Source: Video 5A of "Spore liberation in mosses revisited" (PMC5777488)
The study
The authors film how the teeth around the mouth of the spore capsule of the moss Brachythecium populeum respond to humidity, and study the structure of these teeth. Each outer (exostome) tooth is tapered, about 0.3 mm long, wide at its base and narrow at its tip, and is made of two layers, inner and outer.

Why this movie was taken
To look at one layer by itself. A tooth was cut off and treated with pectinase, and one layer was scratched away; according to the supplement list, the inner layer is the one left here. It lies on filter paper under a stereomicroscope (colour, single panel, no stain or fluorescent marker). A water droplet was placed on the paper about 1 cm away and spread through it to the piece, covering it; the water was later left to evaporate. The caption says hydration and desiccation at time lapse ×6; the methods give 0.1 frames per second, which is hard to reconcile with the 485 frames, so the real frame interval is uncertain. No clock or scale bar is visible in the first and last frames.

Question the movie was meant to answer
Does the isolated layer change in shape or size during wetting and drying, and if so, how and when?

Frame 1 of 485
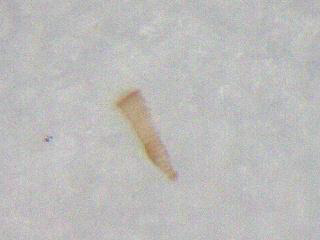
The object is one layer of an exostome tooth, which has no living cells left. In mosses of this type, peristome teeth are built from thickened patches of paired cell walls left after the cells between them break down, so any movement is passive and driven by water entering or leaving wall polymers. An intact tooth joins two such layers. If one swells more than the other along its length, the tooth must bend, as in other hygroscopic bilayers, and this bending opens or closes the capsule mouth and helps control spore release. Removing the outer layer asks what the inner layer does alone: lengthen, curl, or stay inert. Pectinase and scraping may also have altered its walls.

The layer now appears to be in its starting dry state, since the paper around it shows no water film or wet front, though bound moisture can't be judged. It lies extended and nearly straight, tapering from the broad cut base to the narrow tip, with contrast coming from the natural pigment of its walls. Its distal half carries fine cross-bars that end as serrations along one margin, probably transverse wall ridges. The base edge and the opposite margin toward the tip are darker, probably where the wall is thicker, tilted or slightly folded. Base and tip are both in focus with the paper, so the layer lies fairly flat. This shape is the reference for any swelling or curling to come.

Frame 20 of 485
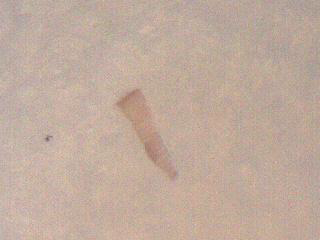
The inner layer is probably still dry, and it has neither curled nor lengthened. The tone of the field flickers: it turns warm at frame 17, returns toward neutral at frames 18 and 19, then turns strongly warm at frame 20. Water wicking between paper fibres should advance as an edge and stay, so this back-and-forth change is lighting or camera colour balance, perhaps as a hand or dropper comes near to place the droplet.

The layer's paler look at frame 20 belongs to the same shift, because the paper around it changes tone too. Its cross-bars, marginal serrations and dark base edge are still there by frame 19, and the paper keeps its dry, fibrous relief.

Base, tip and axis keep their positions, and base-to-tip length holds within about 1%. This interval therefore gives a steady dry baseline against which any response to water can be judged.

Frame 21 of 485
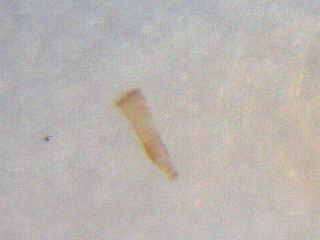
The inner layer still shows its dry form: its base, axis and tip lie where they were, and its cross-bars, serrated margin and dark base edge are sharp. It is probably still waiting for water. The paper beyond the serrated margin shows warm streaks on its fibres, but the fibres keep their dry relief and no edge of wet paper can be seen, so a light or an object near the lamp is the likelier cause.

The layer's natural wall pigment stands out strongly again. Walls could not lose and regain pigment within a frame, and the paper changed tone at the same moment, so this is the camera or lighting and not water entering the walls. Nothing yet tests how these walls respond to water.

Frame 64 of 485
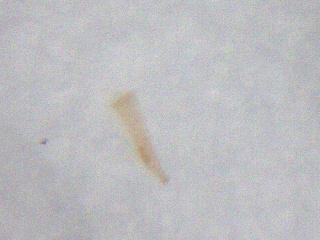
The inner layer has very probably met water and has changed shape slightly, without lengthening or curling along its axis. At frame 22, within one frame, the layer, debris and paper jump together by about a fifth of the tooth's length and go out of focus; the paper was probably nudged or lifted as the droplet was applied. From about frame 26 a boundary in the paper's brightness sweeps in from the side opposite the darker margin and passes under the layer between about frames 35 and 50, as water wicking through the fibres would.

The layer sharpens again by about frame 52, with the field sliding back toward its old place, probably through refocusing. By then its distal part looks 10–20% narrower than when dry, its axis has turned by about 4°, and its cross-bars and serrations have faded. Around frames 54 to 56 the base is sharp while the debris is blurred, so the base probably stands off the paper. Softened walls may have rolled or curled across the tooth, or water may have made a thin serrated margin nearly transparent.

Base-to-tip length stays within about 2% of the dry value. That fits strong bending needing the other layer, but drying must still be seen.

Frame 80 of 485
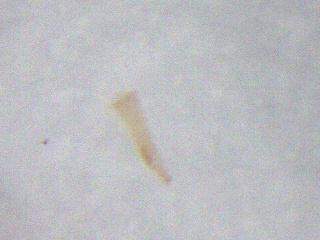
The inner layer stays almost inert while the water keeps spreading. The shaded patch of paper beyond its darker margin shrinks toward the edge of the field, as expected if the wetting front seen earlier is still moving away, while the paper on the opposite side darkens slightly. That second change could be further water or uneven lighting.

The layer's base-to-tip length is unchanged within the blur. Base, tip and the nearby debris all drift the same way by a small amount, so most of this movement belongs to the paper, probably its fibres swelling. The tip moves slightly further than the base, leaving the distal part a touch more curved, but this is close to the measurement limit and slow settling could explain it.

If the walls are now wet, their swelling along the tooth is either very small or nearly even through the layer's thickness. Incomplete wetting of the layer remains possible, because no water film can be seen over it.

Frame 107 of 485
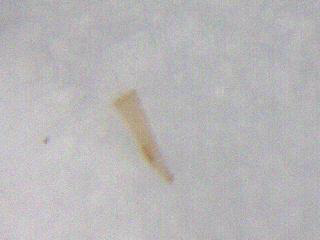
Water is probably now covering the inner layer, which still neither lengthens nor curls. The last shading beyond the darker margin is gone by about frame 89, ending the passage of the first brightness boundary. Behind it, a duller tone spreads from the same side and surrounds the layer by frames 98 to 107. Two edges following each other in the same direction suggest two steps: water first wicks through the paper, then a free film rises over its surface. Changing light could mimic either edge, but is less likely to travel steadily twice.

Base-to-tip length is within about 1% of the dry value. The tip moves a little further than the base and debris, so the axis slowly turns back toward its dry direction while the distal part stays narrow. Surface water or relaxing walls could be moving it; the paper itself barely rotates.

The layer turns duller and more even. With tip and debris in focus, the cross-bars and serrations are still missing, which fits water matching the wall surfaces and removing their scatter.

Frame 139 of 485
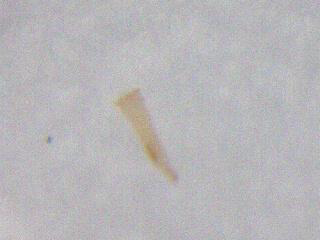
The water film probably finishes spreading around the inner layer over this interval, and the layer still does not curl or lengthen. The duller tone that had surrounded the layer by frame 107 keeps advancing past the darker margin, passes the nearby debris and almost fills the field by frame 139. This steady, one-way progress fits a film creeping over already damp paper, though moving light can't be excluded.

Base, tip and debris drift in the same direction, most likely because the paper carries them as it takes up water. The tip travels furthest and the base least, so the layer's axis keeps turning slowly back toward its dry direction while base-to-tip length stays within about 1% of the dry value. The distal part remains narrower than when dry and the cut base does not widen. Walls swelling across the tooth should have broadened it, so any swelling in that direction is hidden by tilt, rolling or a margin made transparent by water. If the layer is soaked, it shows no sign of bending by itself; drying remains the other half of the test.

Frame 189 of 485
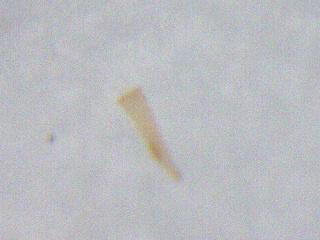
The inner layer holds its narrow, nearly straight form under the probable water film, with no curling. Its axis turns the last degree or two back to its dry direction, because the tip creeps further than the base and the nearby debris. The paper probably still carries the piece, but paper drift alone can't turn it, so the layer itself is settling slowly, through wall relaxation or the pull of surface water.

Base-to-tip length stays within 1–2% of the dry value through about frame 184 and may just be starting to rise at the end. The last brighter patch of paper, beyond the darker margin, fades and leaves an even tone, which fits paper now covered throughout.

The walls have had a long wet spell without bending. Stiff wall polymers laid along the tooth could restrict lengthening, but that is a guess. No sign of drying is clear yet.

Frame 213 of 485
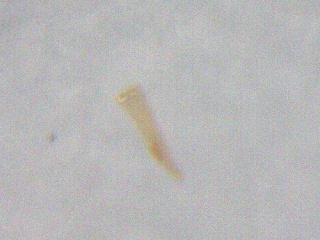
The inner layer lengthens by a few per cent in this interval, the first clear change along its axis. Between about frames 186 and 210 its base-to-tip distance grows to about 5% above the dry value, while the surrounding paper changes scale by less than half a per cent. Most of the gain comes from the cut base moving away from the tip and debris; the tip shifts little. The base may be settling toward the paper, so that a tilted layer is seen at fuller length, or the wet walls may be truly longer along the tooth. Width doesn't change and there is no curl.

From about frame 211 a narrow, curved bright line appears just inside one corner of the cut base, which looks more hollowed by frame 213. A curved water surface pinned on the wall edge would produce such a line. Because a film seems to have covered the paper long before this, the base is probably the first part to reach a falling water surface, though fresh water rising there isn't excluded. The lengthening begins before any line is visible, so optical distortion by this meniscus can't easily explain its start.

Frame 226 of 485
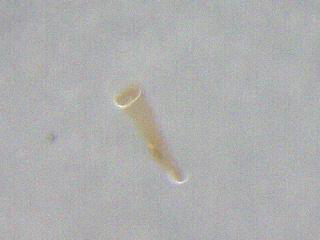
The water film over the inner layer is probably thinning now, letting its highest parts break the surface while the walls stay wet. The bright line at one corner of the cut base runs steadily along the base edge and is nearly a closed loop by frame 226. A second line appears at the tip by frame 219 and widens into a crescent just beyond it, and a small glint develops on the margin beside the dark distal patch.

Each is where a water surface would slope steeply against a protruding wall. Their growth from separate raised points, beginning at the base, suits a falling film better than an advancing one, though a rising film climbing the walls isn't excluded.

The layer stays about 5–6% longer than when dry, and its slight distal curve holds. Surface tension could be helping to stretch it or press it flat. If this is drying, only free water has gone so far; shrinkage should wait until bound water leaves the wall polymers.

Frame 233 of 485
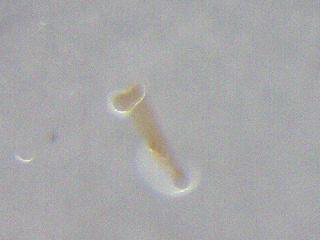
The water film over the inner layer is very probably draining and evaporating, so more of the layer is emerging while its walls are still wet. The bright loop at the cut base widens and its lower edge moves a short way along the layer toward the tip, as a water line would when more of the base breaks the surface. The crescent at the tip grows into a broad pale collar that spreads back along the margin beside the dark distal patch, like a meniscus sloping away from a raised wall. A separate bright arc near the debris by frame 229, and a fainter glint farther off by frame 233, suggest paper fibres are surfacing too, which strengthens the falling-film reading.

The base looks wider and notched, and the tip's end lies slightly farther out. Capillary pull could be spreading the thin walls, but refraction through the curved water could produce both. The layer's axis has not curled. Shrinkage of the wall polymers themselves can't be tested until this free water is gone.

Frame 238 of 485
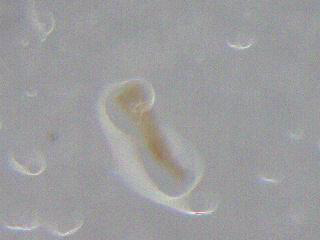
The water film is very probably still thinning, now down to the relief of the paper, while the inner layer stays wet. Around the base and tip, the bright lines move outward off the walls, and by frame 238 they join into one outline around the whole layer, with a broad pale slope on the margin beside the dark distal patch. New arcs appear across the paper from frame 236 and enlarge, mostly facing the same way, as they would if one lamp glinted off water draped over many fibre bumps.

Because the lines leave the walls, they are contours on a curved water surface, so I was wrong to read them as water lines where the layer had emerged; it probably still lies under a draped film.

The base loses its notched, widened look and the tip appears slightly drawn back, while the nearby debris stays put. Refraction and blur explain this better than wall shrinkage, since free water remains. The axis shows no clear curling.

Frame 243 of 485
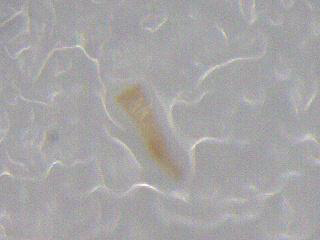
The inner layer changes outline as the water surface around it collapses: its tip draws back and its body broadens while the walls are still wet. The outline narrows on the margin beside the dark distal patch through frame 240, breaks open by frame 241 and joins lines running out across the paper. By frame 243 a branching network covers the field, as expected when a thin film hangs between emerging fibres.

Over the same frames base-to-tip length falls by about 2–3%, mainly at the tip, leaving the layer roughly 3% longer than when dry. The middle and distal parts widen by about a tenth, close to their dry width, and the layer regains an even taper. The sinking film could be pressing the layer flat against the paper or releasing it from a tilt; less refraction at the water surface could also contribute. Drying shrinkage alone would not widen the walls, and free water remains.

Faint cross-lines near the base become easier to see and may be transverse wall ridges, though fine glints are possible. The layer doesn't curl even as this capillary load shifts. Loss of bound water from the wall polymers, the real drying test, has probably yet to begin.

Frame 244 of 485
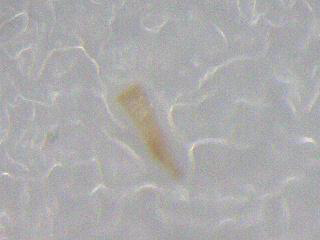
The water film around the inner layer probably continues to thin into the paper, and the layer still makes no movement of its own. The bright lines facing the layer's tip and margins become fainter and more broken, and the faint outline still curving around the cut base is almost gone. Most lines keep their places, as expected if the remaining menisci are pinned on paper fibres and flatten as water drains between them. A small change in focus or exposure could add to the fading over a single frame.

Base, tip and axis stay where they were within the blur. The tip looks slightly narrower and cleaner, most likely because less curved water now lies against it. The cross-lines near the base have largely faded, so they were more likely glints on the wet surface than the transverse wall ridges I suggested. The walls are probably still wet, so their drying response remains untested.

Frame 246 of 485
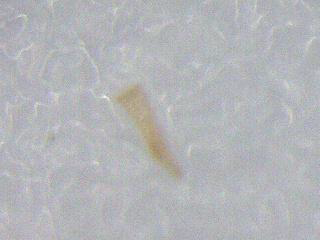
The film around the inner layer has nearly gone, and the layer keeps the broader outline it took up as the film collapsed. The menisci beyond the tip and along both margins break up and mostly vanish by frame 246, probably as water drops below the paper surface. Base-to-tip length stays about 3% above the dry value, and the base, middle and distal widths hold within the blur. The cut base may look slightly more flared at one corner, where a glint persists, but the difference is too small to call a movement.

The broader outline survives after the curved water has gone from most of the margin, so refraction alone doesn't explain it; the layer has probably been laid flatter or has unrolled slightly. Its walls are probably still damp. There is no curling along its length.

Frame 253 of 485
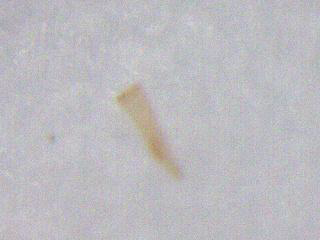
The inner layer has probably lost the last free water around it, and it still doesn't curl or shorten further. The glinting menisci disappear first beyond the tip and opposite the darker margin by about frame 248, then around the base by frame 251. Only a trace remains at one base corner, and this is essentially gone by frame 253. The paper is now matte, as expected when water retreats below its surface fibres, though deeper pores may still be wet.

The cut base looks about 5% wider by frame 253, and it widens as its glint fades, so a capillary pull on that corner is unlikely to be the cause. It may be spreading or unrolling as the water releases it, although a clearer base edge would also make it look wider.

A dark band begins to sharpen along the cut base, resembling the dry starting state. Air replacing water at this edge probably restores its contrast. The walls themselves may still be damp, so shrinkage from losing bound water remains to be tested; surface drainage leaves length about 3% above the dry value and the axis straight.

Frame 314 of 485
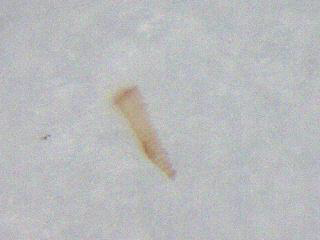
The inner layer completes its return to nearly its dry length, without curling within the plane of the paper, and its cut base now sits higher than its tip. Base-to-tip distance falls by about 2% between frames 253 and 270 and then stays within about 1% of the starting value. Loss of bound water could shorten the walls this way, but so could the base lifting and tilting the layer.

The base edge darkens and sharpens through about frame 270 while tip and debris stay blurred, so this is no refocusing. Air replacing water probably restores its contrast, and the base may also rise into focus. At about frames 289 to 294 the focus is moved: tip and debris become sharp together and the base blurs. At the start all three were sharp at once, so the base is now probably raised, by drying walls bending slightly upward or by how the piece settled. The layer and debris shift together during this refocusing.

Fine serrations along the distal margin opposite the dark patch, and faint cross-bars, reappear from frame 294. They were present in the starting dry state and missing in the water, so they are probably ends of transverse wall ridges, common on exostome teeth, made visible again by air and focus.

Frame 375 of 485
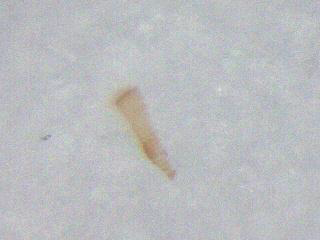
The inner layer stays essentially still through this stretch of drying. Its base-to-tip distance and axis hold within the blur, so the slight shortening I suspected at frame 314 hasn't progressed, and continuing wall shrinkage along the tooth gains no support. The base edge remains softer than the tip, consistent with it still being raised, but that lift isn't visibly growing into a curl.

The layer and nearby debris also stop drifting, which fits paper that has nearly finished relaxing as it dries, or simply a steadier camera. Small bright points appear on the paper beyond the distal margin by frame 345 and persist. They could be drying fibres scattering light or small glints, so they don't date the drying. The marginal serrations soften again, most likely with focus.

If bound water is now leaving the walls, it must be shrinking them very little along the tooth, or almost evenly through the layer's thickness. Residual damp in the paper could still be delaying that loss.

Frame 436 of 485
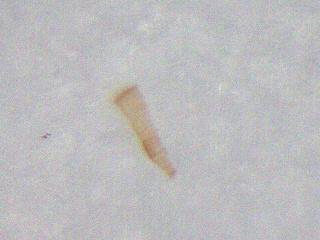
The inner layer stays still as drying probably continues. Base, tip and nearby debris keep their places within a very small common shift, so only the paper or camera has moved. Base-to-tip distance, width and the slight distal bend hold within the blur, and the softer base, which I read as raised, doesn't lift into a curl.

The dark distal patch looks a little more sharply bounded by frame 436, and the serrations on the margin opposite it are again visible. A fold or overlap in the wall tightening as it dries could sharpen the patch, but both features have come and gone with focus, so neither shows shrinkage.

With surface water long gone, continued stillness makes a delayed bend less likely, though the walls' remaining moisture can't be seen. The few per cent of extra length seen in water had already gone, so the layer seems to have finished its response. It probably swells too evenly through its thickness to bend itself. In the intact tooth its bending would then depend on a partner that swells differently, a guess this movie can't test without the outer layer.

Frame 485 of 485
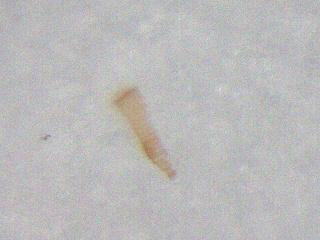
The inner layer ends the movie close to its starting dry form. Base, tip and nearby debris stay put within a very small common drift, so the support or camera is moving, while base-to-tip distance and the slight distal bend hold within the blur. Its length is within about 1% of the first frames, and its base, middle and distal widths match them within the blur, so no lasting shrinkage or hollowing is supported. The cut base remains soft while the tip is sharp, unlike at the start, so a slight lift is the main lasting difference.

Across one wetting and drying, this layer became narrower in its distal half soon after wetting, later grew about 5–6% longer, then broadened and shortened as the water film collapsed and left. It never curled strongly along its axis. Its walls may swell modestly along the tooth but evenly through their thickness, or tilt and flattening may account for the change. Large bending then probably needs both layers. Residual damp, pectinase damage and changes in thickness hidden from above remain open.

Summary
An exostome tooth is dead cell wall, so water entering or leaving its polymers drives all movement. Two joined layers that swell differently must bend. Here one layer, reportedly the inner, is tested alone.

It begins dry, nearly straight and flat, with a dark base edge and a serrated distal margin (frame 1). The tone flicker at frames 17–21 is lighting. At frame 22 the paper jumps and defocuses, probably as the droplet is applied. Two edges then cross the paper in the same direction, probably water wicking through it (about frames 26–90) and a free film following (about 65–142). Water menisci outline the layer from about frame 211, collapse by about 246, and surface water is gone by about 253. Drying probably continues to frame 485.

Measured base to tip, the layer stays within about 2% of its dry length until about frame 184. It then reaches about 5% longer by frame 210 and 6% near frame 230, falls to about 3% by frame 243, and is within 1% from about frame 300. Its distal half looks 10–20% narrower from about frame 52 until the film collapses, then recovers its dry width by frame 243.

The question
Largely answered for this one piece. Shape: no strong curl along the axis appears in wetting or drying. Another piece filmed the same way in this study (Video 5B), presumably the other layer, visibly straightens as soon as it is wetted, its end-to-end distance growing by about a third, so a movement of that kind would have been seen here. The axis turns by about 4° after wetting and slowly returns, and the base ends slightly raised. Size: length rises by about 5–6% and returns, but late, long after the water's apparent arrival, and just before and during the meniscus stage. The paper's own scale changes by less than half a per cent while the length rises, so magnification doesn't explain it. A base settling toward the paper, flattening or refraction could explain part or all of it. If real, the inner layer swells modestly lengthwise without bending itself, and bending would need a differently swelling partner. In another moss, *Pylaisia levieri*, evenly built inner-layer fibres are thought to expand when wet and open teeth whose outer layer has little fibre (PMC11282784). The uncertain frame interval prevents rates.

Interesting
1. The layer lengthens mainly by its base moving outward (frames 186–210), before any meniscus is visible, and shortens mainly by its tip drawing back as the film collapses (about 233–243), before its walls should be dry. Such a sequence suits a layer being lowered, pressed flat and released by surface tension at least as well as simple swelling. Moderate confidence in the length change, low in its cause. Full immersion under a coverslip and saturated vapour, which wets walls without a meniscus, compared in side view, would separate these. Whole exostomes of *Regmatodon declinatus* become 1.44 times longer when wet (PMC10656297), so large lengthening is possible in other mosses but isn't seen here.

2. The distal half looks narrower in water although wet walls should swell. It may roll or curl across the tooth, or its thin serrated margin may become transparent in water. Low to moderate confidence. Polarized or confocal imaging of the wet layer, with untreated and pectinase-only controls, would tell.

3. Serrations and cross-bars in the distal half are visible dry at the start and again from frame 294, and missing in water. They may be transverse wall ridges, which could stiffen the layer across its width and guide swelling lengthwise. Moderate confidence that they are structures, low for that role. Scanning electron microscopy of the same piece, polarized light for fibril direction, and swelling measured along and across the tooth would test this.

